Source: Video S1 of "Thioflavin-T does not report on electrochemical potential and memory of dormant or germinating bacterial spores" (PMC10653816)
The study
The authors expose bacterial spores to germinants together with the fluorescent dye thioflavin-T (ThT) and follow single spores, to test whether ThT staining is a valid readout of spore electrochemical potential and of spores' memory of earlier germinant exposure.

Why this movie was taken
It shows many individual wild-type Bacillus subtilis spores (strain PS832), heat-activated, stuck to a poly-L-lysine-coated coverslip and given the nutrient germinant L-valine (10 mM, 37 °C) with 10 µM ThT at time 0. Left: phase contrast, whose intensity in each spore is used to follow germination state. Right: ThT fluorescence of the same field, shown in green. ThT is a positively charged dye that has been used as a membrane potential probe in growing cells and also binds some proteins; what it reports in spores is under test. Widefield imaging, stated as 15 s per frame for about 60 min; the file has 212 frames, about 53 min at that rate. No clock or scale bar is visible in the first and last frames.

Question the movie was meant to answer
How, if at all, do phase-contrast intensity and ThT fluorescence of individual spores change over time with constant germinant, and how do the two relate?

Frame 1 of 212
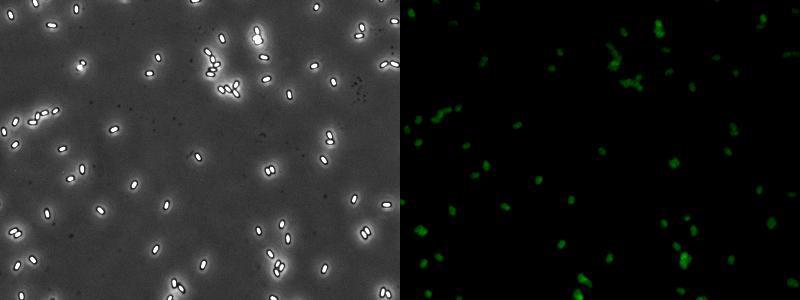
These *Bacillus subtilis* spores are still dormant, each holding a dehydrated core packed with calcium dipicolinate (CaDPA) inside an inner membrane, a peptidoglycan cortex and a protein coat. Essentially every spore is phase-bright, because the dry, CaDPA-rich core refracts light strongly; I see no clearly phase-dark spore, so germination has not visibly begun.

From other work, L-valine crosses the outer layers and binds the GerA receptor in the inner membrane. This commits the spore, monovalent cations leave, and the SpoVA channel then releases CaDPA. The enzymes CwlJ and SleB degrade the cortex, and the core takes up water and swells. Phase intensity therefore reports CaDPA loss and hydration, and heat activation primes the receptors so that more spores respond, and sooner.

ThT already marks the dormant spores at the first frame, weakly on single spores and more strongly where they cluster, probably because their signals overlap. This early signal could reflect cationic dye drawn to a negative potential, or simply dye binding to the coat and other outer proteins; at this resolution the frame cannot separate them. The test is whether ThT changes before, with or after each spore's loss of refractility, and whether spores that stay dormant change at all.

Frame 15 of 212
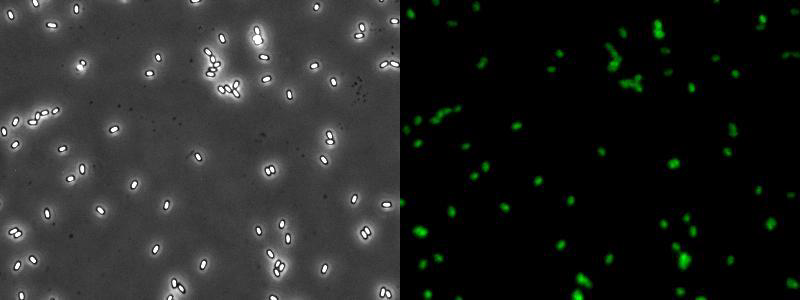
The spores take on more ThT while still refractile, so the rise in dye signal comes before any visible CaDPA release or core hydration. Over these roughly 3.5 minutes nearly every spore brightens in ThT, about twofold in a typical one. The gain is fastest in the first two minutes or so and then slower, but still climbing, while I see no spore turn phase-dark. Their cores have presumably kept most of their CaDPA and stayed dry.

The gradual, nearly synchronous rise looks like cationic dye working its way into binding sites, probably in the coat and other outer layers; in other work ThT mainly stains the inner coat [PMC13637824]. The companion recording of coatless spores supports this, because most of them show almost no ThT while refractile, although its dark end is clipped. Commitment through GerA usually varies more between spores. Still, L-valine and ThT arrived together, so an early change in potential, for instance from monovalent cation efflux, remains possible. A germinant-free control would help separate the two.

Spores also differ: some isolated ones brighten strongly while others stay dim. This could reflect differences in coat, permeability or germination progress, and it will matter whether the brighter ones lose refractility first.

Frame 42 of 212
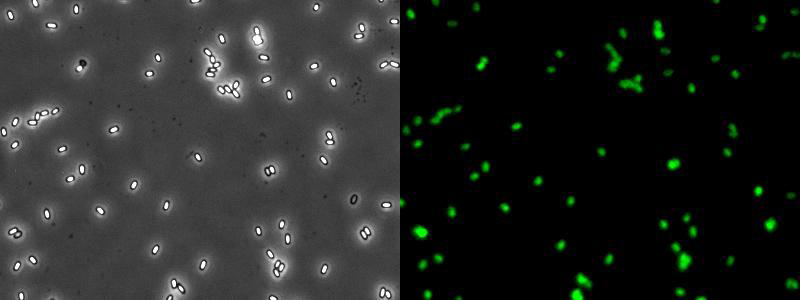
The first spores are now completing germination, and where the order can be followed ThT steps up just before refractility falls. The clearest is an isolated spore near the right edge of the field. Its ThT roughly doubles between frames 24 and 28 while it is still almost fully refractile. It then dims from about frame 29 and is dark by about frame 36, so its core has lost CaDPA and taken up water about a minute behind the dye, which stays high. One member of a touching pair toward the upper left darkens even earlier, by about frames 26 to 28, and one member of the lower-left pair steps up near frame 25 and dims from about frame 30; signal from their partners blurs the exact order there.

Most spores remain refractile and keep gaining ThT slowly, so general dye loading has not finished. On top of it, each germinating spore adds its own abrupt step. Because that step begins before the visible fall in refractility, bulk core hydration and extensive cortex breakdown are unlikely to start it; altered permeability, ions or outer-layer binding sites are more likely, and a potential change is not excluded. The isolated spore was not unusually bright at frame 15, so early staining did not predict its early germination. The spread in timing is typical of variable GerA commitment.

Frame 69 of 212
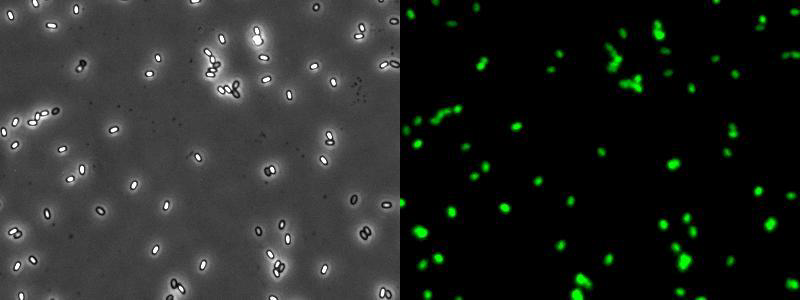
More spores now complete germination one at a time, and the ThT step again comes before the loss of refractility. One isolated spore near the lower left brightens in ThT by frame 47 but visibly dims in phase only around frames 53 to 60, two to three minutes later. A spore above it brightens by frame 60 and is clearly dim by frame 69, while two others have just brightened and are still refractile. About a third of the spores that can be followed have lost at least half their refractility.

Neighbours without a step stay mostly refractile but go on gaining ThT slowly and smoothly. General loading therefore continues in dormant spores, and what marks germination is the abrupt rise above it, not the dye level alone.

The germinating spore has probably already committed through GerA, and early changes in ions, permeability or outer-layer proteins let more dye bind; in other work cortex breakdown largely follows CaDPA release. In a few spores, such as the lower member of a touching pair on the right side, ThT slips back slightly as refractility falls. That could be dye redistributing, a small loss of potential, or the dried core no longer concentrating the light. ThT stays high in the spore that darkened by about frame 36, so the signal does not collapse once the core hydrates.

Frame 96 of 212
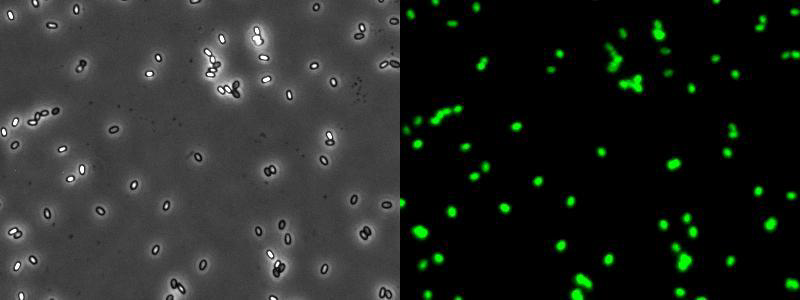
Germination is now spreading through the population, and in the isolated spores that can be followed the ThT step is an early sign of it. A lower-left spore brightens in ThT by about frame 79 but is dim in phase only from around frame 87, roughly two minutes later. The spore just below the chain's right-hand end and another in the lower left, already strongly stained at frame 69, have since darkened. In the left-hand chain two more members brighten by about frames 75 and 84 and lose refractility by frame 96; a third steps up near frame 87 and is dimming. Two spores near it have just stepped up and have barely begun to dim.

The step therefore starts before bulk CaDPA release and core hydration. In other work single *B. subtilis* spores take about 7 minutes from commitment to CaDPA release [PMC12077093], so a step only a minute or two ahead probably falls after commitment, close to the opening of SpoVA. In several spores ThT dips as refractility falls and then recovers, in some within two or three minutes, so the rise is not always a single smooth step. Lasting binding explains the persistence more easily than a transient potential, but the movie cannot decide. The refractile spores that have not stepped gain ThT only slowly, so time in dye alone does not produce the abrupt rise.

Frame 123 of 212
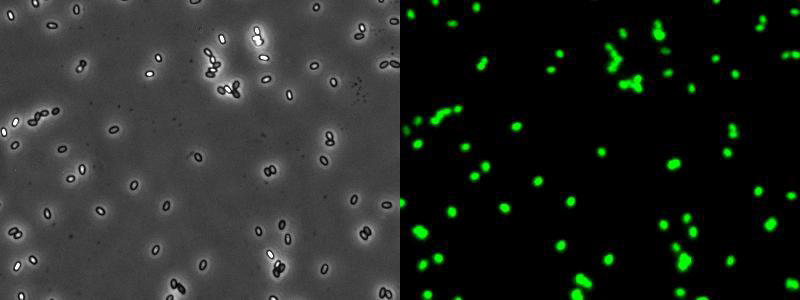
Commitment continues one spore at a time, again with the ThT step first. Of two neighbouring refractile spores just right of the upper cluster, the lower brightens in ThT by about frame 105, begins to dim in phase around frame 112 and is clearly dim by frame 123, so its CaDPA loss and core hydration trail the dye by two to five minutes. Its ThT slips back part of the way as the core dims. The upper spore, in the same medium, stays refractile and gains dye only slowly. One spore below the left-hand chain, strongly stained but refractile at frame 96, has darkened by about frame 105, as an early step would predict.

A few others have gained ThT but are only starting to dim, including the left member of a pair just left of the upper cluster, which stepped up around frame 114; its partner stepped earlier and has already lost part of its refractility. Two weakly stained spores at the left edge remain dormant, with no step yet, probably because their receptors have not yet driven commitment.

Most of the spores that can be followed are now dark and keep their ThT, favouring lasting binding, probably at altered outer layers, over a transient potential. The partial slip around core hydration shows that some of the signal can change, whether from dye redistribution, optics or potential.

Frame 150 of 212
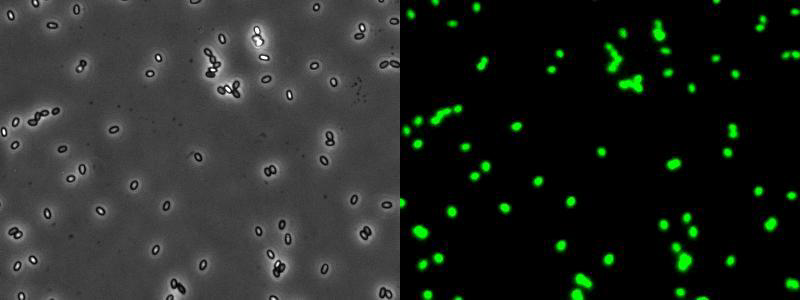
The late spores are now committing too, including three that had stayed weakly stained beside germinated neighbours. Of the two at the left edge, the inner one steps up in ThT around frame 131, begins to dim near frame 137 and has lost half its refractility by about frame 145, so CaDPA release and core hydration trail the dye by roughly one and a half to three and a half minutes. The outer one steps up around frame 132 and has begun a slow decline in refractility. The upper spore beside the main cluster steps up around frame 139 and stays refractile for almost three minutes, only starting to dim as frame 150 is reached. These spores respond fully once they start, so they were slow, probably because their receptors needed longer to trigger release.

The left member of the pair beside the upper cluster has darkened by about frames 132 to 134. Spores that darkened long ago keep their ThT with no visible decline, though display saturation could hide small changes. This still favours lasting dye binding during germination over a brief potential change, without excluding a sustained one.

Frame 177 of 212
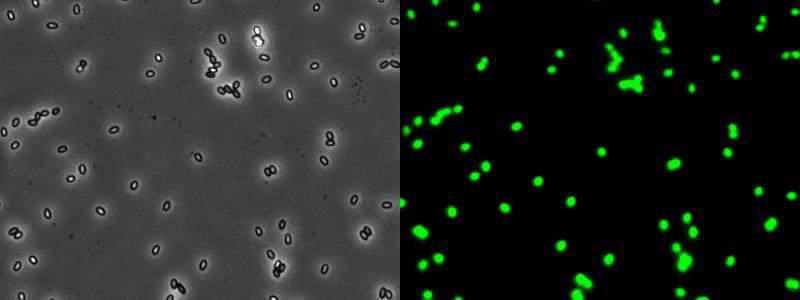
The germination wave is tapering off as the last committed spores complete CaDPA release and core hydration. The upper spore beside the main cluster, stained since about frame 139, dims steadily from about frame 150 and has lost half its refractility by frame 160, so its core hydration trails the dye by about three to five minutes. The outer left-edge spore, stained since about frame 132, is half dimmed by about frame 165 and darker still by frame 177. In the lower limb of the upper cluster, one refractile member goes dark between about frames 151 and 156, showing how quickly release can run once it starts; its ThT rose slightly near frame 146, but bright neighbours and near-saturated signal make that step uncertain.

ThT in the two late isolated spores falls back noticeably, by roughly a tenth to a fifth of its peak, as refractility falls, then levels out or begins to recover. Dye redistribution, altered optics as the core loses its refractility, or a partial loss of potential could each do this. Most earlier germinators stay strongly stained, which still favours lasting binding.

Nearly every isolated spore has now made its ThT step and lost refractility, although some keep a narrowed bright centre. The clearest exceptions are in crowded places: members of an upright stack and one spore sandwiched in the upper cluster stay bright and could be slow, superdormant or tilted.

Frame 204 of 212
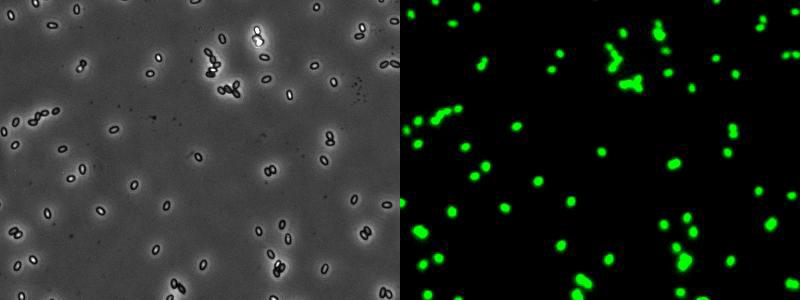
The population has reached a near plateau: over almost seven minutes I see no clear new germination, either as a ThT step or as a loss of refractility. The spores that could commit under this constant L-valine have mostly done so, and the germinated ones remain dark ovals without visible elongation. That is expected if L-valine triggers germination but does not supply what outgrowth needs.

Germinated spores keep their ThT, and several whose signal is not at the display ceiling still gain a little, including the late left-edge spore, which is recovering from its earlier dip. Signal that persists and even creeps upward long after CaDPA release fits continued, lasting dye binding, probably to coat or other outer-layer proteins and perhaps to newly accessible inner sites, but a sustained potential could look the same.

A few spores in crowded places, in the upright stack and sandwiched in the upper cluster, remain bright and may be superdormant, slow or tilted. Several isolated spores and one in a pair also keep a bright though narrower centre, among them one in the lower left. These are not dormant controls: each had its own ThT rise with a partial fall in phase intensity. Their cores are probably only partly hydrated, or oriented so that they still focus light. A spore's own history is therefore more informative than its brightness at one moment.

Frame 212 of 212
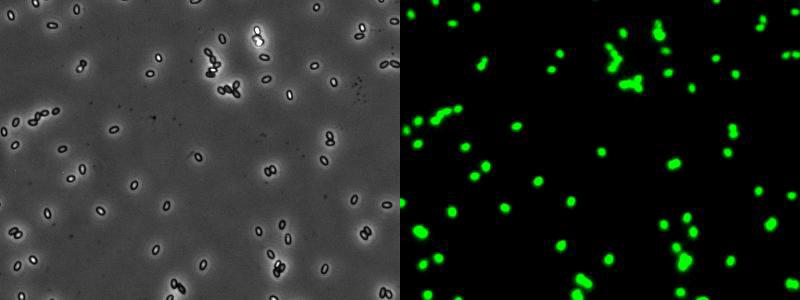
The spores do not visibly change over these last two minutes: no spore shows a new ThT step or loses refractility, so the plateau under constant L-valine holds to the end. The germinated spores stay dark and unelongated with strong, nearly level ThT. A few members of crowded groups keep bright cores and may be superdormant, very slow or tilted, while the isolated spores with bright centres have already germinated at least in part.

Across the movie, the isolated spores that could be followed loaded dye while dormant, quickly at first and then slowly, stepped up in ThT at individual times, and began to lose refractility about a minute later. The step therefore accompanies an early stage of germination, just before bulk CaDPA release and core hydration. In many spores ThT dipped briefly as the core hydrated, then recovered and persisted. This persistence fits lasting binding, probably to coat or other outer-layer proteins, better than a brief potential change, but a sustained potential remains possible. In the companion recording most coatless spores stain little while dormant, which points to the coat for the early loading, yet many still gain some ThT as they germinate, so other sites or a potential may contribute. Ionophores would test this further, and a germinant-free control would isolate the early loading.

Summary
Dormant *B. subtilis* spores stay refractile because their dry cores are packed with CaDPA. From other work, L-valine activates GerA, committing the spore to ion release, CaDPA release through SpoVA, cortex breakdown and core hydration.

At frame 1 the spores were refractile and weakly stained. Over about 3.5 minutes nearly all gained ThT together, about twofold, without visible germination, and those still dormant went on gaining it slowly for as long as they stayed dormant. From about 6 minutes (frame 26), individual spores began to darken. Germination then spread asynchronously, and most spores were dark by frame 123 (about 30 minutes). In isolated spores a distinct ThT step came first; refractility usually began to fall about a minute later and was half lost about 1.5 to 5 minutes after the step. ThT often dipped briefly during that fall, then recovered and stayed high. The last clear cases half-darkened by about 41 minutes (frame 165). A plateau then held to 53 minutes, with no visible elongation and only a few spores, mostly in crowded groups, still fully bright.

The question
ThT rises in stages: fast early loading shared by most spores, a slow climb while they remain dormant, then an abrupt step at a time particular to each spore. The step usually precedes the fall in phase intensity, so it accompanies an early germination event just before bulk CaDPA release. In other work the lag from commitment to release in single spores is about 7 minutes [PMC12077093], so the step probably falls after commitment. Frames 24 to 36, 104 to 125 and 139 to 160 show this best in single spores; frames 123 to 212 show persistence. How brightly a spore stained at frame 15 did not predict when it stepped.

The movie answers the timing question clearly for isolated spores, but only partly for clusters, where signals overlap. It does not identify what ThT reports, and the published reading is disputed between membrane potential and coat binding [PMC11841064]. Persistence favours lasting binding, and most coatless spores in the companion recording show almost no dormant staining, which points to the coat for the early loading. Many of them still gain ThT as refractility falls, so other sites, a sustained potential or display limits remain open.

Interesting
1. Refractility began to fall within about three minutes of the ThT step, whereas the step itself came anywhere from about 6 to 35 minutes. Slow, variable commitment followed by a more uniform programme could explain this. I am fairly sure of the pattern, which held across about 40 isolated spores. Varying GerA levels would test the cause.

2. Several touching spores germinated separately: at frame 42 some pairs had one dark and one refractile member, and in the lower-left pair the second followed about 18 minutes after the first. CaDPA can itself trigger germination at high concentration, but a neighbour's release evidently did not act at once. I am fairly sure there was no immediate triggering; a delayed effect is open. Comparing paired with isolated spores, including *cwlJ* mutants, would test it.

3. Some strongly stained spores kept a bright though narrower centre to frame 212, for example in the lower left, after a ThT rise and a partial fall in phase. Their cores may be only partly hydrated, perhaps stalled after CaDPA release began. I am unsure, since focus or tilt could contribute. Raman measurement of CaDPA and cortex-lytic enzyme mutants would help.

